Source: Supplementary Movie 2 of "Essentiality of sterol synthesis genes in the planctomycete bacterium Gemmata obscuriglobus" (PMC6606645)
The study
Gemmata obscuriglobus is a budding planctomycete bacterium that makes the sterols lanosterol and parkeol. The authors interfere with sterol synthesis, by interrupting synthesis genes or with chemical inhibitors, and examine growth, membranes and cell division.

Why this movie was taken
It belongs to a pair of time-lapses of cells treated with terbinafine, a drug used to inhibit the sterol synthesis enzyme squalene monooxygenase; the companion movie has the drug alone. Here the cells received 100 µg/mL terbinafine and 1 µg/mL added lanosterol. Both were given before imaging, because lanosterol could not be mixed evenly into the agarose pad; the pad for treated cells contained terbinafine. Cells came from 4-day cultures. One field is shown in phase contrast (100× objective), with no fluorescent marker. Frames are 30 min apart, over about 14 h (28 frames). The scale bar is 5 µm (printed as "mm" in the extracted legend, taken as µm).

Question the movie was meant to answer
How do the appearance and division of terbinafine-treated cells behave over time when lanosterol is supplied?

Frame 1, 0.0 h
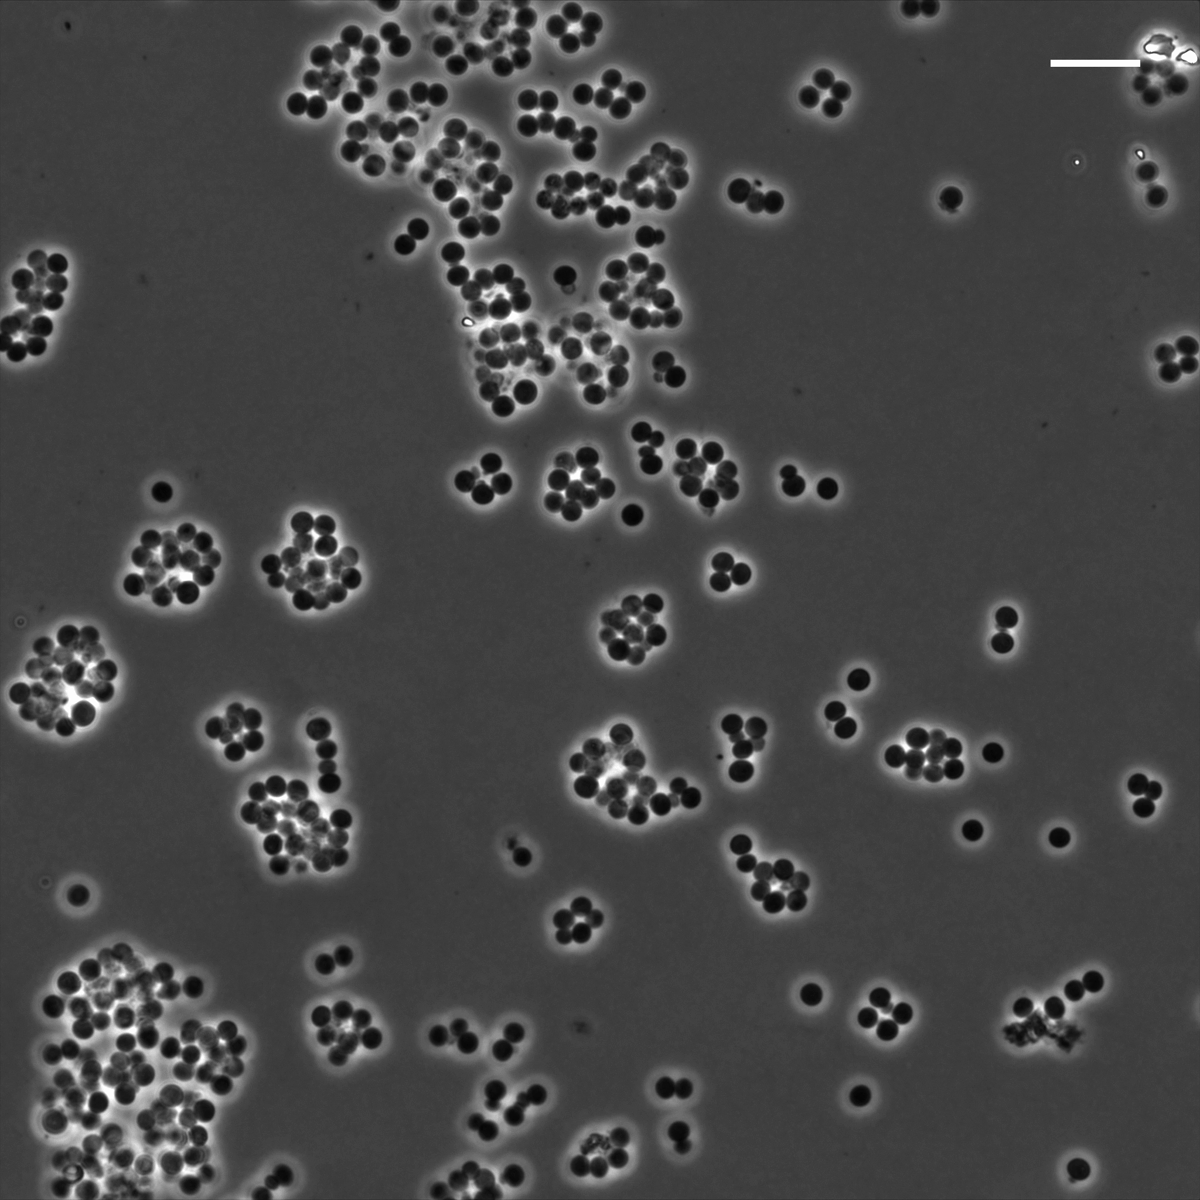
Gemmata obscuriglobus is a roughly spherical bacterium that divides by budding: a mother cell pushes out a small daughter at one site, which swells to near mother size before separating. From other work, its envelope includes an extensively infolded inner membrane. The cell makes sterols by oxidising squalene with squalene monooxygenase, then cyclising the epoxide to lanosterol and parkeol. Terbinafine blocks the oxidation step, while supplied lanosterol enters downstream of the block. If cells can take it up, the experiment asks whether this sterol alone sustains intact membranes and budding, without necessarily restoring parkeol.

At the start, most cells look intact. Single cells and small groups are round, about 1.1 µm across and uniformly phase-dark, meaning they retain dense cytoplasm. Several carry a smaller attached sphere, consistent with buds at different stages, though a still image cannot show whether these are growing. Many cells sit in ring-like or rosette clusters, probably descendants that stayed together or cells that adhered during culture. Inside the larger clusters some cells are paler or mottled amid diffuse material, which may be leaked contents or matrix, or cells lying out of focus. Since treatment preceded imaging, this is not an untreated baseline, and any damage could also date from the four-day culture.

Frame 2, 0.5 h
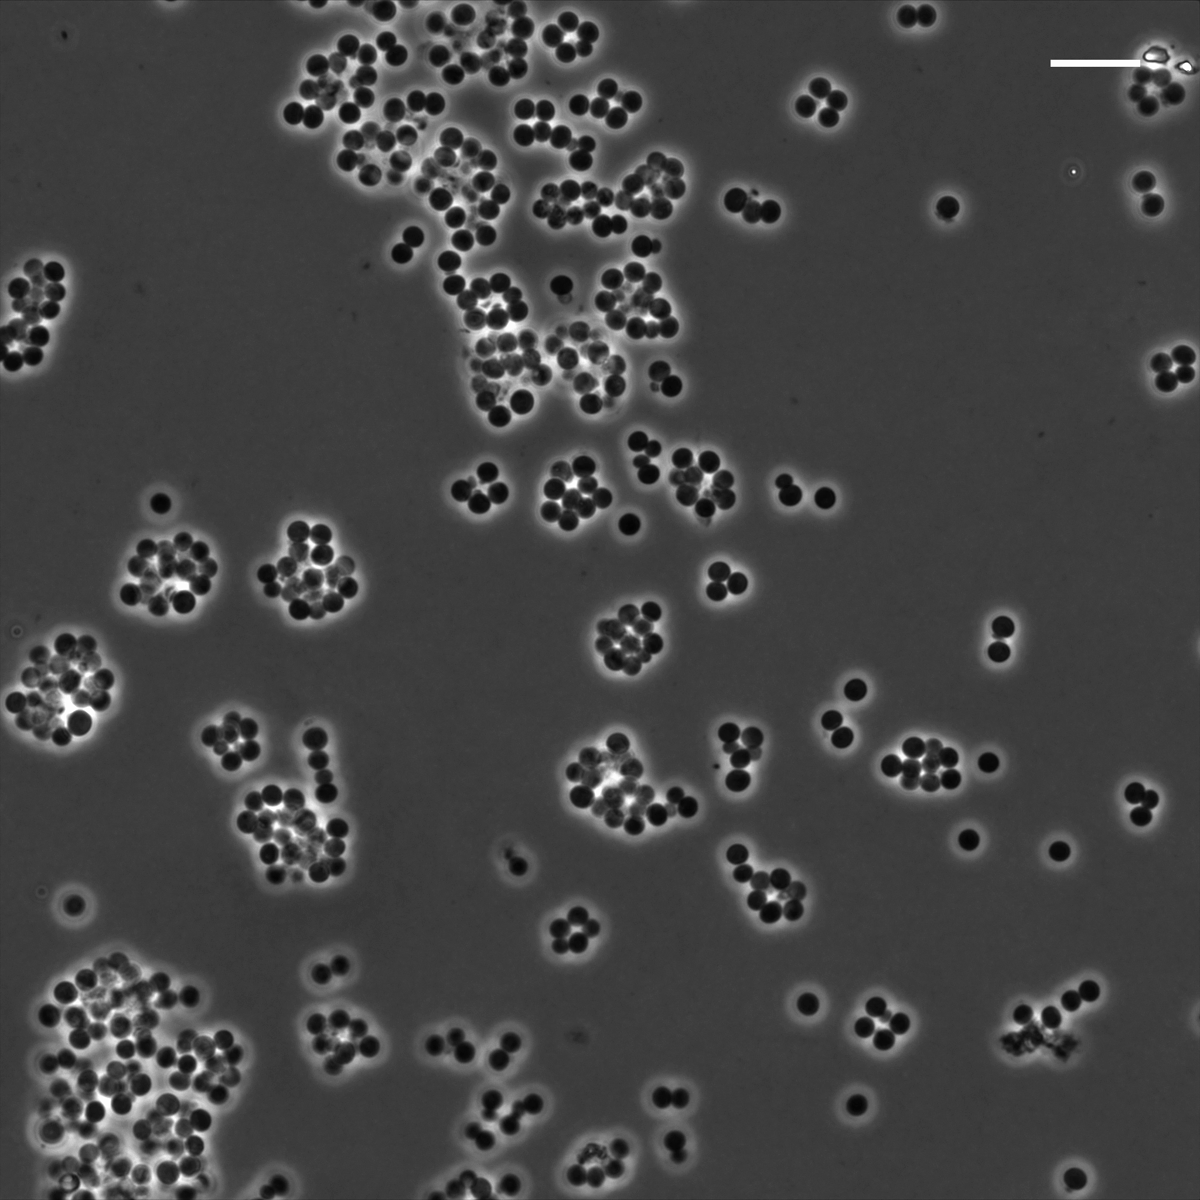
The cells stay intact over this half hour: none has separated or lysed, and the whole field has only drifted together. Little change is expected, because a full budding cycle in *Gemmata* takes about 12 h from first bud to separation (PMC2656463), so 30 min is a small part of one. Growth is just at the edge of what can be measured. On the isolated mother beside the small rosettes, the attached sphere widens from about 0.78 to 0.83 µm while the mother keeps her size, and the faint bud in a four-cell ring toward the lower right is slightly clearer. These hint that some attached spheres are growing buds, but one interval cannot separate that from a change of focus.

The dark cells stay dense and round, which argues against rapid, widespread envelope failure under terbinafine plus lanosterol. The paler, mottled cells inside clusters are largely the same ones as before and have not visibly worsened, so any damage there probably predates imaging or advances slowly. One dark cell near the upper clusters still carries a pale little sphere, possibly a bud that has lost its contents. This interval cannot yet show whether lanosterol is supporting division.

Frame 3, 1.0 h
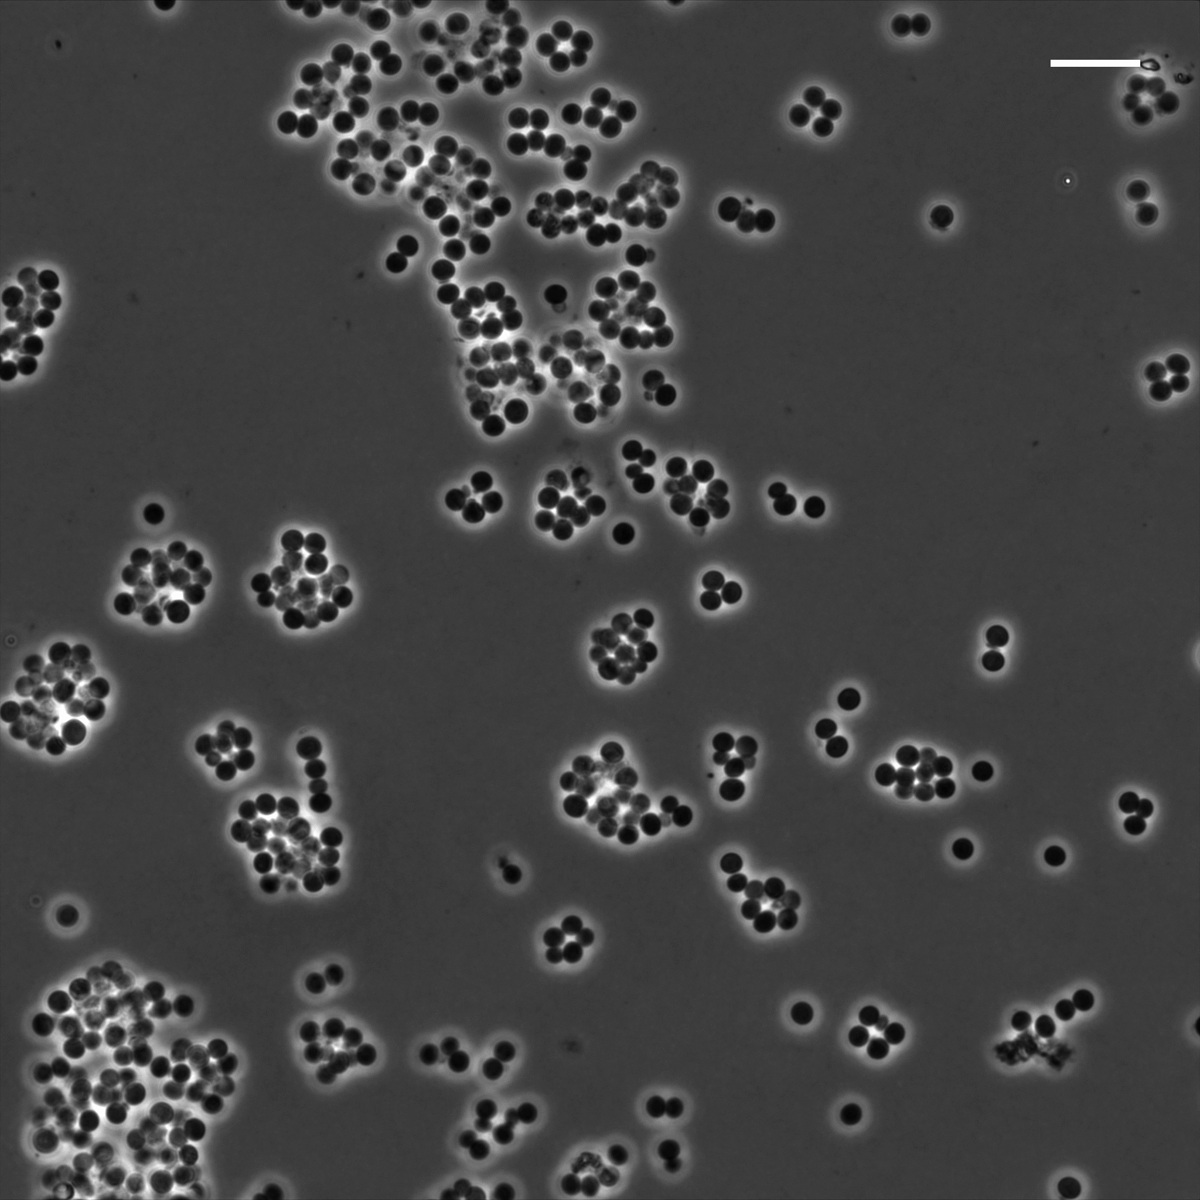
One cell has lysed, the first clear loss of integrity in the movie. In the small rosette below the central clusters, an outer cell that was dense and round half an hour ago is now a shrunken, irregular remnant with a pale centre, and faint material lies just outside it. An envelope breach that released cytoplasm would explain this, since phase darkness tracks dense cell contents. An adjoining inner cell also looks smaller and less regular, so it may be damaged too or partly hidden by the remnant.

The collapse fits within one 30 min interval and struck a cell with no obvious earlier paling, suggesting abrupt rupture rather than slow leakage. The other rosette members stay dark, so failure is cell-specific so far. Lanosterol evidently did not protect every cell, but one death cannot be attributed to terbinafine over culture age. With the drug alone, phase-bright bodies already show in some cells by this time, and none is seen here.

Bud growth also continues. The sphere on the isolated mother beside the small rosettes is about 0.87 µm wide, up from 0.78 µm at the start, and the bud in the lower-right four-cell ring now stands out from its mother. Some treated cells are therefore probably enlarging daughters.

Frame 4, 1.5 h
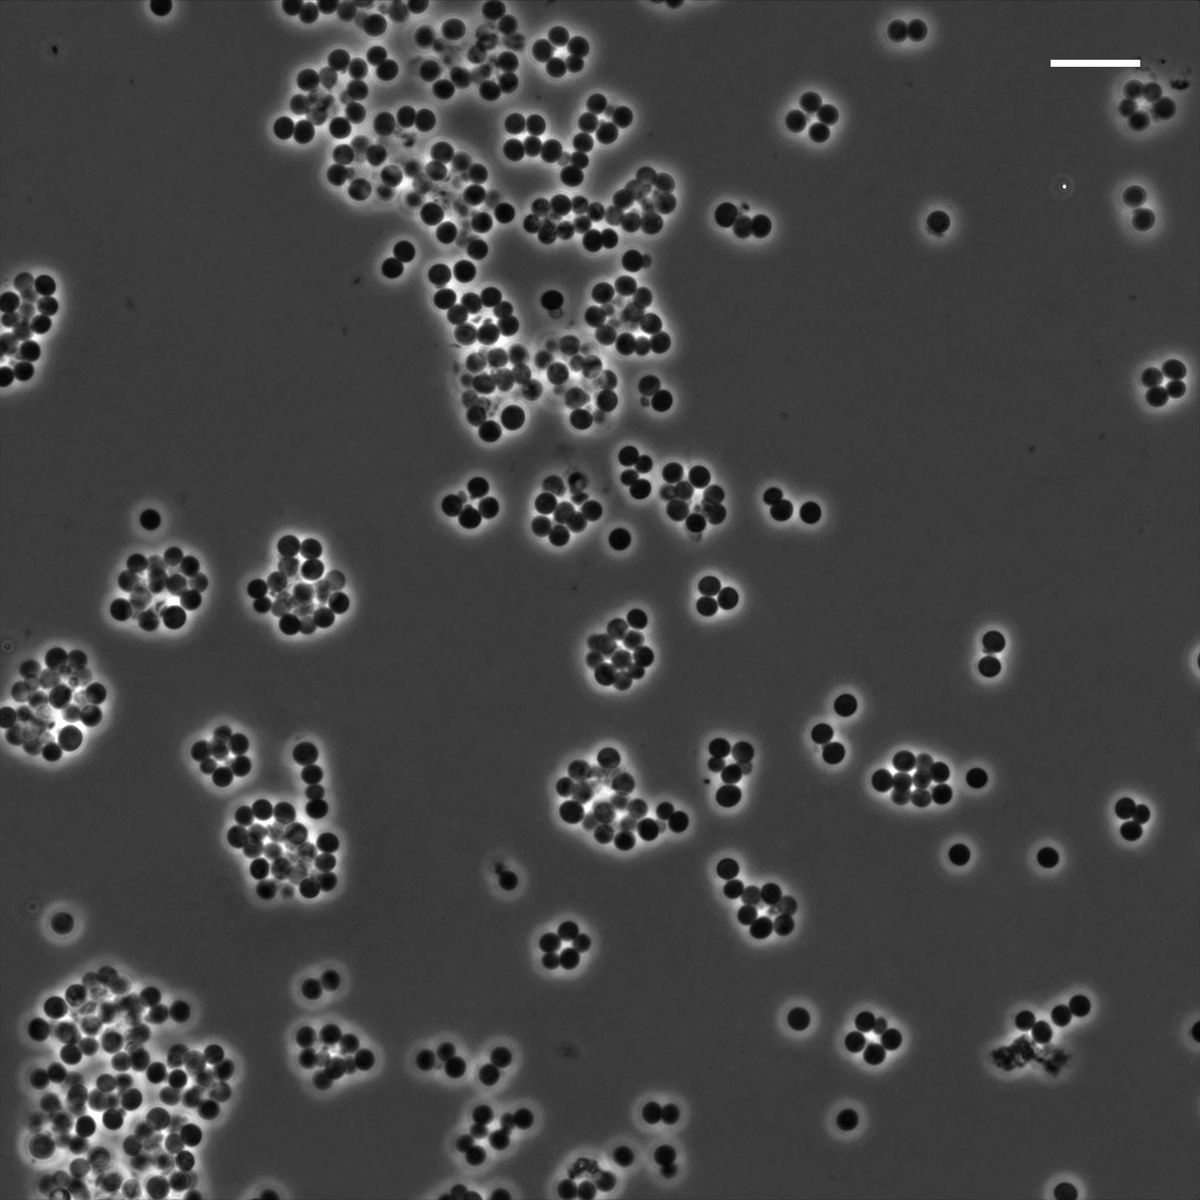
Budding is now measurable, so at least a few cells are building daughters under terbinafine plus lanosterol. On the isolated mother beside the small rosettes, the bud has grown steadily from about 0.78 µm at the start to 0.94 µm, while the mother keeps a diameter near 1.1 µm. The bud in the lower-right four-cell ring has become a distinct sphere about two-thirds as wide as its mother. In a four-cell group beside the rosettes, two smaller spheres also widen next to unchanged partners. Steady enlargement in several separate groups fits new envelope and cytoplasm better than rotation or refocusing, which would shift mothers and buds together.

The cell that lysed earlier persists as a hollow remnant, and most of its neighbours remain dark, so its death has not obviously spread and no second cell clearly bursts.

Cells also rearrange: one linking two of the upper clusters has rolled sideways, opening a gap, while a nearby small group has swung into contact with a short chain. These moves look like loose adhesion and passive repositioning, not daughter separation. Whether the growth depends on lanosterol is a separate matter, since untreated growth is not shown here.

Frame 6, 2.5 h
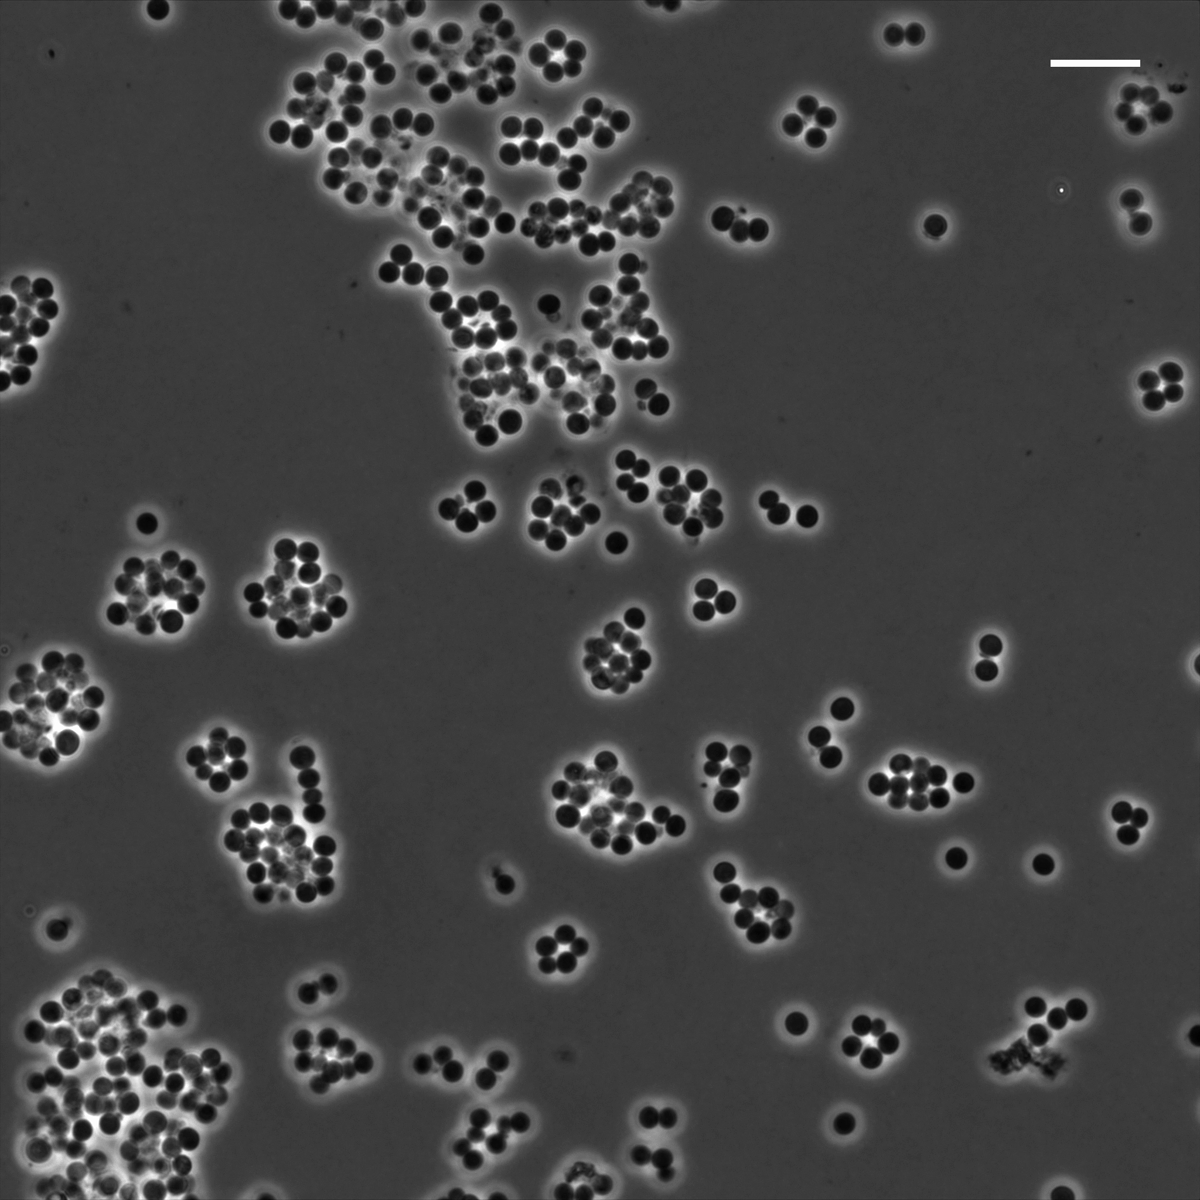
A solitary cell starts a bud, the first visible from its beginning. The lone cell above the lower-left colony was smooth and round until 1.5 h. It shows a small knob at 2.0 h and a distinct sphere about 0.58 µm wide at 2.5 h, roughly half the mother's diameter. A bud rolling out from beneath could look similar, but other sites support growth: the bud beside the small rosettes reaches 0.97 µm, and a small sphere begins to show between the cells of a pair near the lower-left colony. Treated cells given lanosterol can therefore start daughters as well as enlarge existing ones.

Cell contacts also shift. Two cells at the top of a central cluster roll sideways toward a neighbouring pair and join it by 2.5 h. A single cell beside the right-hand rosette closes its gap, and one near the bottom edge moves up against a pair. Adhesive envelope surfaces, plus liquid between cells and pad, probably draw neighbours together.

No cell bursts outright, and the earlier husk persists. In a rosette below it, however, one dense edge cell develops a pale wedge by 2.0 h that remains at 2.5 h, probably early damage to that cell, although overlap with a neighbour could contribute.

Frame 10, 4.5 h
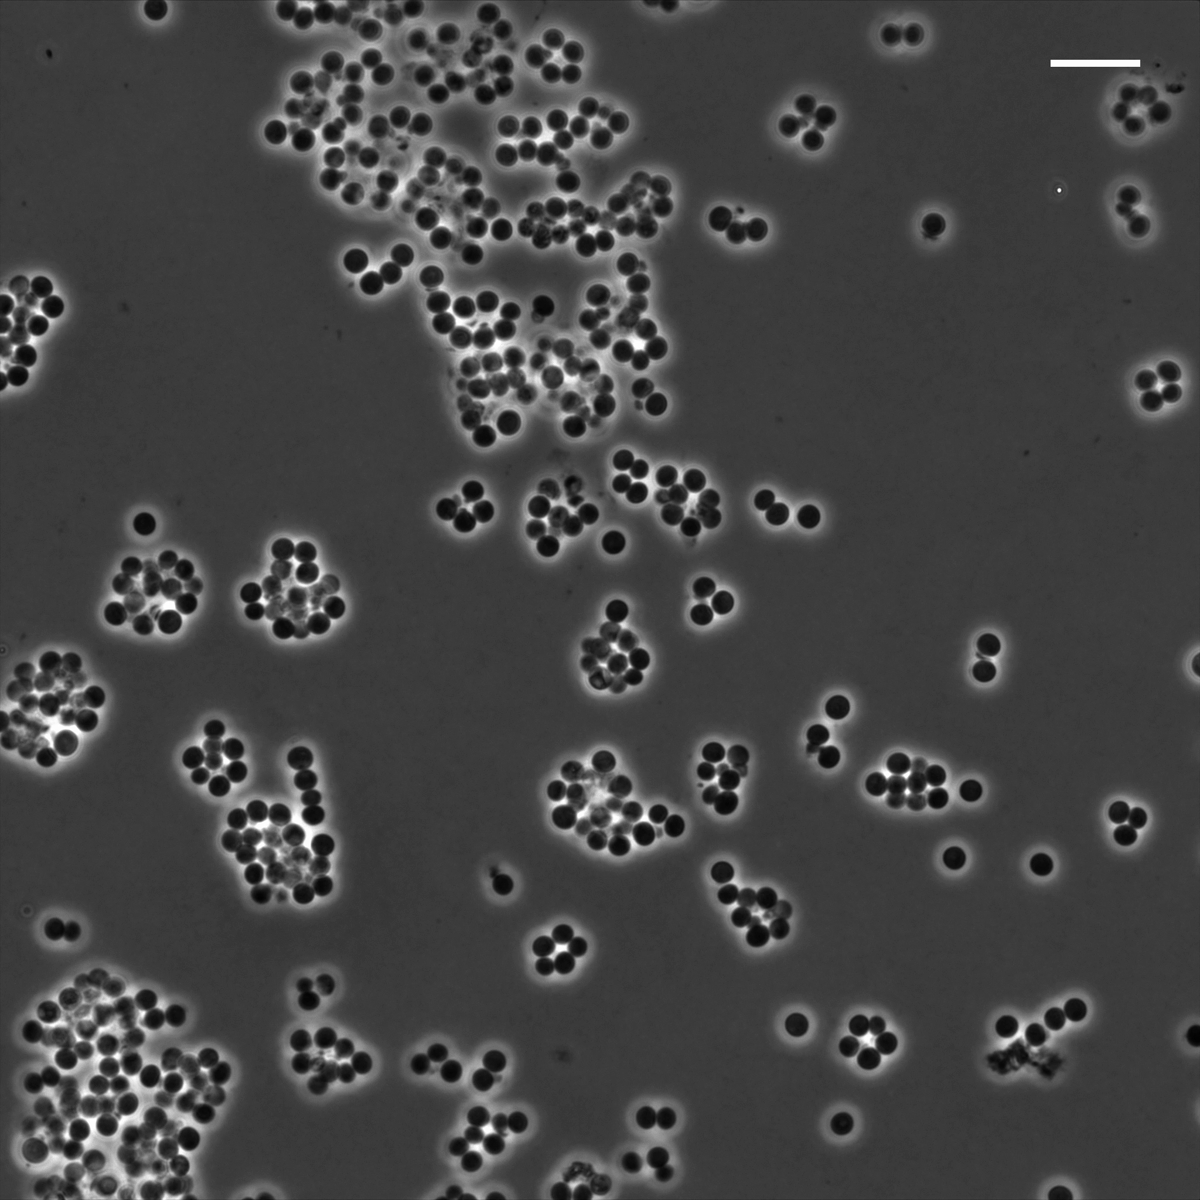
Several buds grow large, so division is advancing in isolated groups where newcomers can be excluded. The bud on the lone cell above the lower-left colony widens from about 0.58 µm to more than 0.8 µm, beside a mother about 1.0 µm across. The small sphere in the nearby pair goes from about 0.44 to 0.70 µm. New buds also emerge between the cells of the upper-right pair and in the three-cell group above the right-hand rosette. Progressive enlargement at several sites cannot readily come from rotation alone.

Cell contacts keep turning over. The short chain beside the central clusters breaks by 3.0 h: its outer cells swing away from the end cell, then gain a full-sized neighbour by 4.0 h. That is too fast for bud growth, so the extra cell probably moved in or came out from behind another. A cell beside the right-hand rosette also moves off, confirming that docking is reversible.

No further cell clearly bursts. One partner of the pair near the lower-left colony does turn grey and mottled from about 4.0 h while the other carries the growing bud, so damage and growth sit side by side. Most cells retain dense cytoplasm.

